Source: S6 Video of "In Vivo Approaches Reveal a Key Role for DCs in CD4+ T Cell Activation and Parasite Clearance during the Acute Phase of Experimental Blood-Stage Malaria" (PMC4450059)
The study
The authors deplete or image dendritic cells (DCs) in mice to examine what these cells do in the spleen during Plasmodium chabaudi infection. Confocal intravital microscopy is done on the surgically exposed spleen of deeply anaesthetised mice.

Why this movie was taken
It is the uninfected (naïve) control for imaging DCs together with CD4+ T cells; a companion movie shows an infected mouse. The host is a C57BL/6.CD11c-YFP mouse (YFP+ cells green; the reporter mainly marks DCs but is not fully exclusive to them) that received 5 million sorted polyclonal splenic CD4+ T cells from CFP mice (blue/cyan). No parasites were given. Single panel, a 3D region of the subcapsular spleen, 28 µm deep in 4 µm steps. The printed clock runs from 0 to about 49 min 47 s over 120 frames, about 25 s apart; the caption instead says 60 min and 15 s per frame. Printed scale bar 100 µm.

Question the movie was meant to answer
Without infection, how do the transferred CD4+ T cells and the YFP+ cells behave, and what contacts, if any, do they make?

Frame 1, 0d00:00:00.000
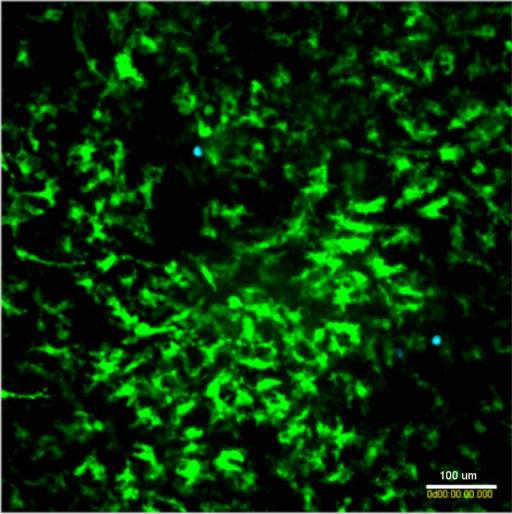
This is the spleen just beneath its capsule, in an uninfected mouse. The tissue here is probably mostly red pulp, where blood percolates past resident phagocytes. YFP+ cells, largely dendritic cells but perhaps including some macrophages, form a dense network. Many are branched or elongated, and some curl around unlabelled spaces tens of micrometres wide, which probably hold vessels, blood cells or unlabelled host cells rather than being empty. This shape suits antigen sampling, since processes extend each cell's reach.

CD4+ T cells normally scan dendritic cells for peptide on MHC class II. In other lymphoid tissue, brief contacts are typical without cognate antigen, whereas recognition slows the T cell and prolongs contact. The transferred cells are polyclonal and no parasite was given, so few should find a match; the movie tests how they behave at this baseline.

At the start, only two CFP+ T cells are distinct, both compact and rounded, plus a fainter one that probably lies deeper. Their scarcity fits most recipients' T cells homing to white pulp, probably below this 28 µm volume. One sits beside YFP+ cells at the edge of a sparse area; another lies where YFP+ cells are few. Adjacency in one frame establishes neither contact nor arrest.

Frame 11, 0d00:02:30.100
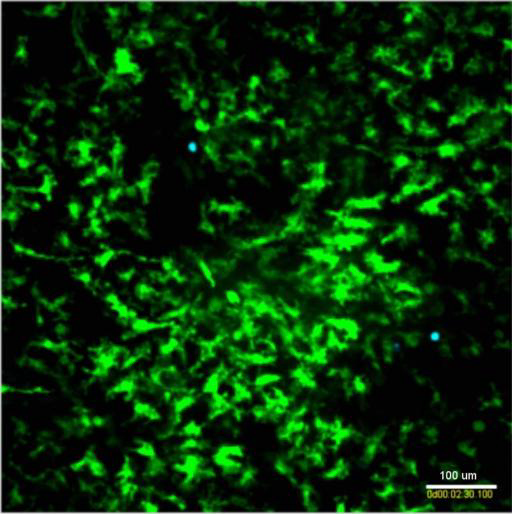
Both clearly visible CD4+ T cells stay almost in place, as T cells in mouse splenic red pulp mostly do, rounded and nearly stationary (PMC7237890). Measured against neighbouring YFP+ cells, one shifts only about 4 µm in 2.5 minutes, slightly away from the nearest YFP+ cell, and the other does not measurably move. T cells scanning lymph nodes typically cover about 10 µm per minute. Slowness alone cannot separate a resting cell from one arrested by antigen, but neither cell is wrapped by a YFP+ cell, so they are probably just lodged. The fainter T cell brightens until about 0:45 and then dims, probably moving in depth.

Other CFP+ spots are brief: one appears among YFP+ cells only at 1:00, another at 2:00 and much fainter afterwards. These are probably T cells carried past in blood or crossing the sampled depth.

YFP+ cells keep their positions while remodelling locally, as expected of resident antigen-sampling cells. In the dense cluster, one upright cell body shrinks and dims gradually, mostly between 0:45 and 2:00, while a nearby rounded cell becomes oval. Process retraction could explain the first change, but so could a slight depth shift.

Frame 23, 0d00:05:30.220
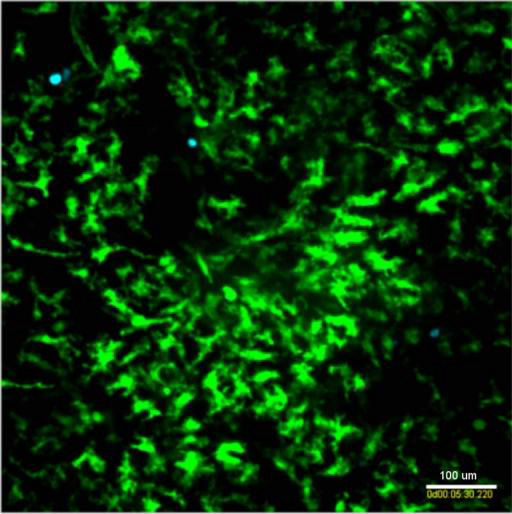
A new CFP+ CD4+ T cell enters the sampled volume by 5:15 and travels about 20 µm in the 15 seconds to 5:30, past branched YFP+ cells. At roughly 80 µm per minute this is too fast for typical T cell crawling, so blood flow through the red pulp probably carried it. It first appears about 100 µm inside the nearest field edge, so it came from above or below the imaged depth rather than from the side. The faint spot beside it at 5:30 lies where the cell was 15 seconds earlier, so it is probably the same cell caught moving during the stack.

The T cell in the sparse area dims mostly between 4:00 and 4:30 yet barely moves sideways, so it is probably shifting in depth, through its own migration or tissue movement. The other T cell stays beside its YFP+ neighbours without being wrapped, and elongates slightly. This persistence shows retention, not antigen recognition.

YFP+ cells remain anchored while their arms change. In the dense cluster, slender processes that framed a dark space at the start, and had partly broken up by about 2:00, outline it again by 4:15, and the upright body that shrank earlier has partly recovered. Reversals like this fit local probing, but also small depth shifts.

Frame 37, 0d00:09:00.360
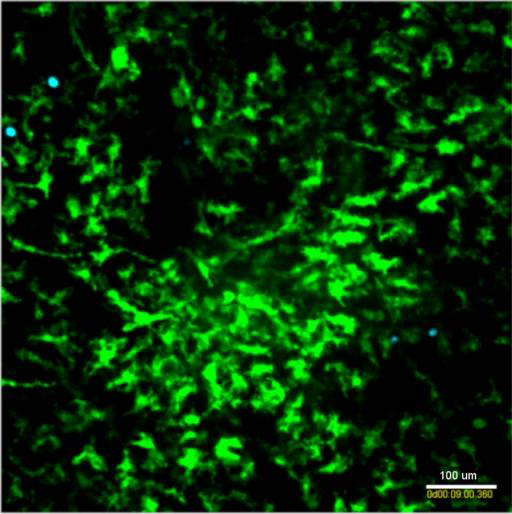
CD4+ T cells reach this layer quickly and then lodge, without settling on a YFP+ cell. One streaks through the YFP+ network from 8:00, covers about 100 µm by 8:45, and by 9:00 sits near the field edge beside YFP+ processes. That is about 140 µm per minute, and it smears into several spots within single frames, so blood almost certainly carried it; T cells caught in splenic flow make similar sharp, linear movements (PMC7237890). The earlier arrival has stopped too, shifting only about 5 µm in 3.5 minutes near branched YFP+ cells.

The T cell at the edge of the sparse area keeps most of its signal until 6:45, then drops sharply at 7:00, flickers, and is barely visible at 7:45 and at 9:00 without moving far sideways. It is probably sinking, so its stay beside YFP+ neighbours may not have ended. In the other sparse area the resident T cell brightens and a second, dim one strengthens nearby, neither moving much sideways.

Between 7:45 and 8:45 many YFP+ profiles in the dense cluster change together, and the dark space outlined earlier is obscured. So synchronous a change fits a tissue depth shift better than remodelling. The cells themselves remain anchored.

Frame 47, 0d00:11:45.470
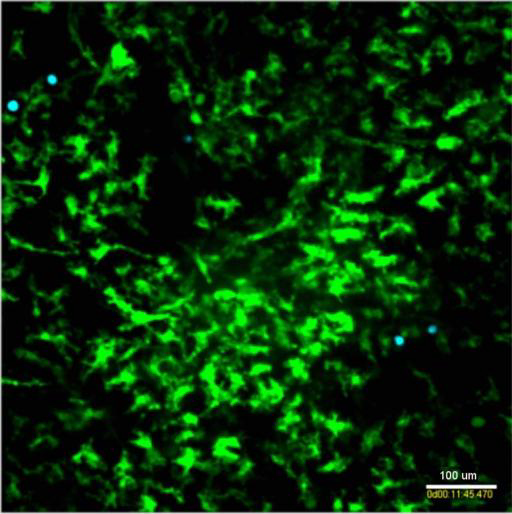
CD4+ T cells here can switch abruptly between travelling and resting. The newcomer near the field edge barely moves until 9:45, covers roughly 30 µm by 10:30, then stays put through 11:45. At over 40 µm per minute, this burst exceeds typical T cell crawling, so blood flow probably dislodged it and carried it before it lodged or adhered again. It stops near YFP+ processes but remains round and unwrapped, so the stop does not show recognition. Its neighbour moves only with the tissue drift.

In the sparse area, the dim T cell brightens by about 10:00 and shifts roughly 10 µm, while its companion is dimmer by 11:45. Opposite changes suggest individual movement in depth rather than a shared tissue shift. The T cell at the other sparse area's edge is more clearly visible again, so it had probably sunk rather than left.

YFP+ cells remain anchored, with no visible gathering around T cells. One arched YFP+ profile in the dense cluster closes into a ring around a dark space by about 10:00 and stays closed. As this follows the depth shift at 8:00–8:45, a different level of the same cells could explain it as well as an extended process.

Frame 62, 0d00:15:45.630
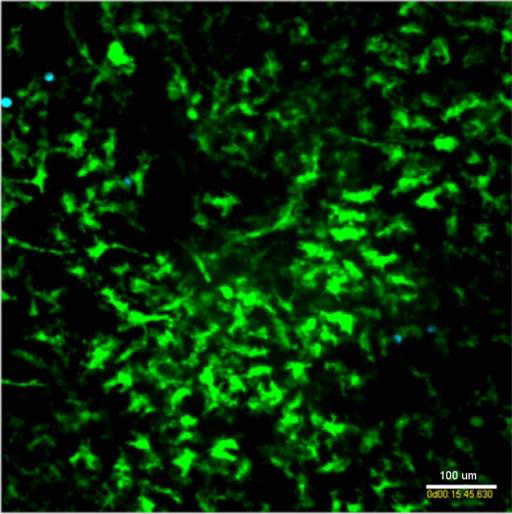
Without infection, CD4+ T cells continue to turn over in this layer with no sign of being held by YFP+ cells. A bright T cell appears by the sparse area at 13:45, is about 35 µm closer to the field edge at 14:00, split into two fainter spots, and is gone by 14:15. More than 100 µm per minute fits transit in blood, and the two spots are probably one cell caught moving during the stack. From 15:15 another dim T cell lies against a branched YFP+ cell, too recently to call a contact.

The newcomer at the field edge stays lodged, creeping about 5 µm beyond tissue drift, and its companion moves only with the drift. In the sparse area, both T cells now dim together while barely moving sideways, which suits a local tissue shift better than the independent depth movement I inferred earlier.

One elongated YFP+ cell in the dense cluster rounds up by about 13:00 and stays compact, while its neighbours largely keep their shapes. This looks like individual remodelling, perhaps process retraction, with no visible T cell beside it. The ring-like profile nearby reopens into an arch by about 14:45.

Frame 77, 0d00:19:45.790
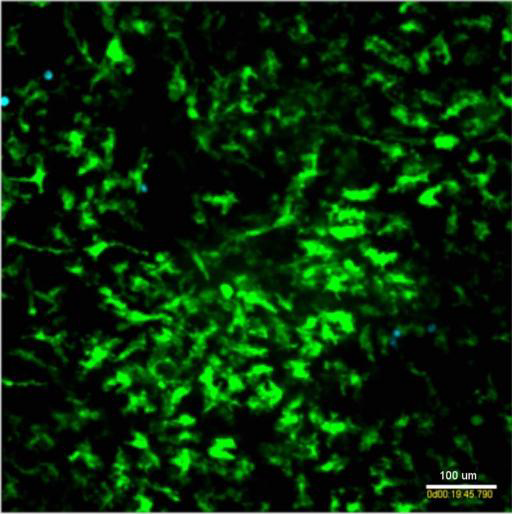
A CD4+ T cell pauses against a branched YFP+ cell, then shifts along it and pauses again. It stays on one side from 15:15 until about 17:00, moves roughly 20 µm by 18:00, and since then rests at the tip of the YFP+ cell's other side, bordering the dark area. About 20 µm per minute is within T cell crawling speed, so active migration is more likely here than carriage by blood. Movement along one dendritic cell is what scanning would look like, but close apposition at this resolution cannot prove contact or signalling, and the YFP+ cell does not visibly wrap it.

The two T cells near the field edge remain lodged. In the other sparse area, one shifts about 7 µm beyond drift and, from about 18:30, a dim spot appears beside it, probably another cell changing depth.

The arched YFP+ profile in the dense cluster, which has bordered the same dark space since the start, closes a little further around it by about 18:00 while its neighbours change less. This could be a flexing process or a small change of level, so it is not a newly formed enclosure. No CFP+ T cell is visible inside.

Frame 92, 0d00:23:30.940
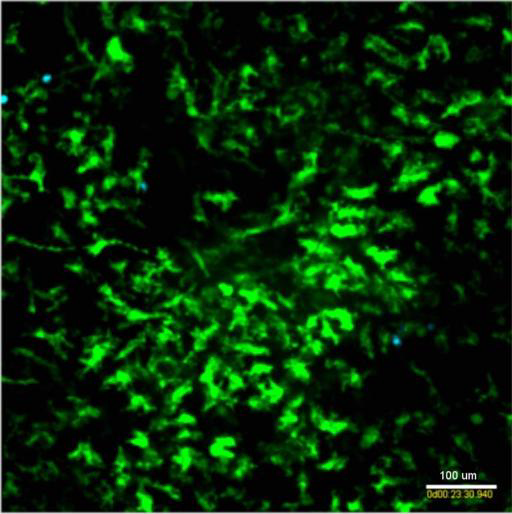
A CD4+ T cell now lingers beside one YFP+ cell. The T cell at the tip of the branched YFP+ cell has stayed there since 18:00, moving only with tissue drift, and has now been near that cell for about 8 minutes. Without visible wrapping or a measure of signalling, this could be adhesion or local confinement without cognate antigen as easily as scanning.

Elsewhere the T cells keep changing places. In the sparse area, the brighter of two adjacent T cells moves a few micrometres further off and has faded almost completely by 21:30, while the dim one that appeared beside it at about 18:30 stays, dims until about 22:15, then brightens strongly by 23:30. The site is therefore still occupied, but by a different cell. A brief CFP+ streak crosses the dense cluster only at 22:00, probably another T cell carried in blood. Near the field edge, one lodged T cell elongates slightly and creeps about 7 µm beyond drift, suggesting slow crawling, while its companion holds still.

The arched YFP+ profile keeps its general form around the dark space, and the other YFP+ cells remain anchored without gathering around any T cell.

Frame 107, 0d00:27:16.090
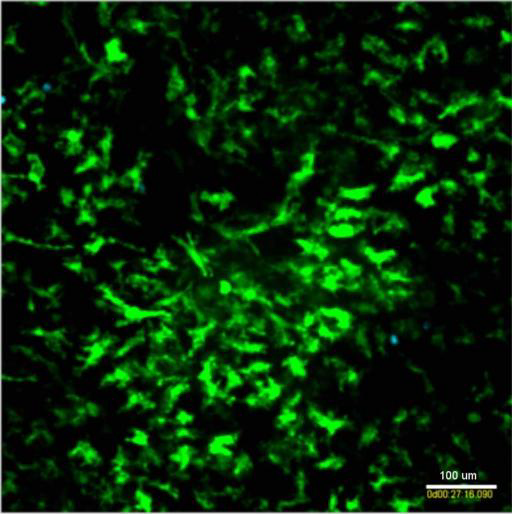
Without infection, the CD4+ T cells still show no sign of being captured by YFP+ cells; most simply stay put. One of the pair near the field edge creeps about 13 µm over the interval, slow for an actively scanning T cell, and loses about half its signal as if also moving in depth. Its companion stays lodged. The T cell beside the branched YFP+ cell keeps its place but fades, so it lingers without visible wrapping. In the sparse area, the brighter T cell moves only with drift.

Between about 26:00 and 26:45, slender YFP+ processes above and beside the dense cluster brighten and the long strand extends further, while nearby compact profiles dim. A small tissue depth shift explains this best, because separate cells change together and none moves sideways. The arched YFP+ profile in the cluster closes into a ring over the same period. That timing makes the depth shift, or overlap with a neighbour, a likelier cause than a newly extended process; no T cell is visible inside.

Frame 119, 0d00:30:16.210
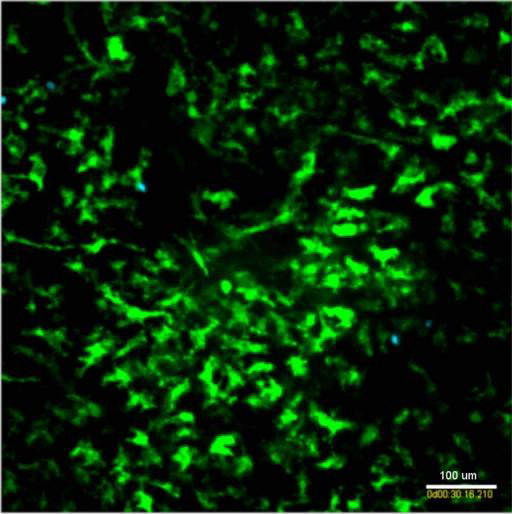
A CD4+ T cell stays at the tip of the branched YFP+ cell, now about 15 minutes after it first appeared beside it. It more than doubles in brightness by 28:45 and is brightest at 30:16, without moving sideways beyond tissue drift. The bright T cell in the sparse area changes far less, so this one probably rose back toward the imaged layer, and its earlier fading was not departure. Such a long stay without known antigen shows that proximity here cannot be read as recognition; adhesion or confinement at the border of the dark area could hold it equally well.

The pair near the field edge moves little beyond the drift, so the earlier creeping has paused. In the sparse area, one T cell stays put and the dim one shifts only a few micrometres.

The slender YFP+ strand above the dense cluster fades back between about 28:45 and 29:45, and the YFP+ ring loosens toward an arch with a stalk below over the same time. Both changes reverse together, which supports a temporary tissue depth shift. The ring was therefore probably a change of level or an overlapping neighbour, not lasting enclosure of a cell.

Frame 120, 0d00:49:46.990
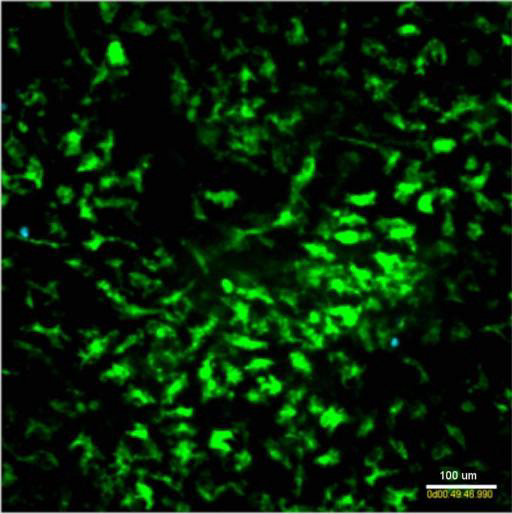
Without infection, the sparse CD4+ T cells exchange through this layer without gathering on YFP+ cells. Between 30:16 and 49:47 nothing was recorded here, so only the outcome is known. The T cell that lingered beside the branched YFP+ cell is no longer visible there; it may have left or, having faded and returned before, may only have sunk. One of the field-edge pair is also gone and the other is faint. A bright T cell now lies beside a slender YFP+ process well away from these sites. It could be a new arrival or one of the missing cells, since flow, or crawling at about 10 µm per minute, would cover the distance.

In the sparse area, the T cell that had kept within about 3 µm of one place from the start to 30:16 has disappeared, while the neighbouring site is occupied by a bright, unwrapped T cell. Whether that is the same cell as before cannot be told.

YFP+ cells remain anchored, although their outlines differ more than over equally long earlier intervals. In the dense cluster, the arch has thickened and separated from its stalk, and a ring-like profile is now compact bodies, through process remodelling, depth shift or both. Residence here is thus variable, with no visible sign of antigen-driven clustering.

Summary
In the uninfected spleen, YFP+ cells, mostly dendritic cells, form an anchored subcapsular network through which a few CFP+ CD4+ T cells pass or lodge. The large YFP+ bodies keep their relative positions from 0:00 to 49:47 apart from shared tissue drift, while their outlines change. Some changes look local, such as one cell rounding up by 13:00; synchronous ones, at 7:45–8:45 and at 26:00–26:45 (reversed by about 29:45), fit depth shifts better.

T cells stay sparse, about two to six in view, and compact. They show two behaviours. Some move fast, probably in blood: about 20 µm in 15 s at 5:15–5:30, about 100 µm in 45 s at 8:00–8:45, and a transit at 13:45–14:00. Once lodged they barely move; one keeps within about 3 µm from 0:00 to 30:16 but is gone at 49:47. Another appears beside a branched YFP+ cell at 15:15, shifts about 20 µm along it between 17:00 and 18:00, is still there at 30:16 and is not visible there at 49:47. No clustering develops.

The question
Partly answered. Without infection, YFP+ cells stay anchored and T cells are few, arriving or passing quickly and otherwise nearly stationary (frames 9:00, 15:45, 27:16). Rounded, almost stationary T cells and fast flow-borne ones are also reported in red pulp of mouse spleen (PMC7237890), so slowness here need not involve dendritic cells. T cells come close to YFP+ cells, and one remains beside a branched cell for about 15 minutes (15:15–30:16), so long proximity occurs without infection. No YFP+ cell visibly wraps a T cell, and no T cell cluster forms, including at 49:47. True contact is not resolved, and antigen recognition is not measured. With so few T cells, 28 µm depth and possibly little white pulp sampled, contact frequency and duration cannot be estimated. The clock advances 15 s per frame, as the caption says, until 30:16, then jumps once to 49:47, so speeds before the jump stand if the scale bar is right; T cells 8–10 µm across suggest it is. Comparison with the infected companion needs care: its YFP signal matches, frame by frame, another movie captioned naïve, with a different scale bar.

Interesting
1. T cells arrive fast and stop abruptly (5:15–5:30, 8:00–8:45), and one is moved on again by about 30 µm before lodging (9:45–10:30). Blood may carry them until they adhere in the red pulp. Confident of the movements, less of the cause. Test: label plasma and vessel walls, image faster, and block integrins.

2. Two neighbouring sites in a sparse area hold T cells for long periods, away from the densest YFP+ network. One keeps the same cell for 30 minutes; the other changes occupant around 21:00–23:30 and is occupied at 49:47. This could reflect an adhesive or confining niche not built by YFP+ cells. Fairly sure of the residence, unsure of the niche. Test: photoconvert single T cells, image deeper, and stain stroma and macrophages.

3. Some YFP+ cells border dark spaces as arches from the start, and one closes into a ring and reopens repeatedly (closed about 10:00–12:15 and from 26:30). They could be enclosing unlabelled cells or small vessels, perhaps sampling blood. Low confidence, because both closures follow or accompany depth shifts. Test: label red cells and vessels, take finer depth steps, and use a reporter that separates dendritic cells from macrophages.

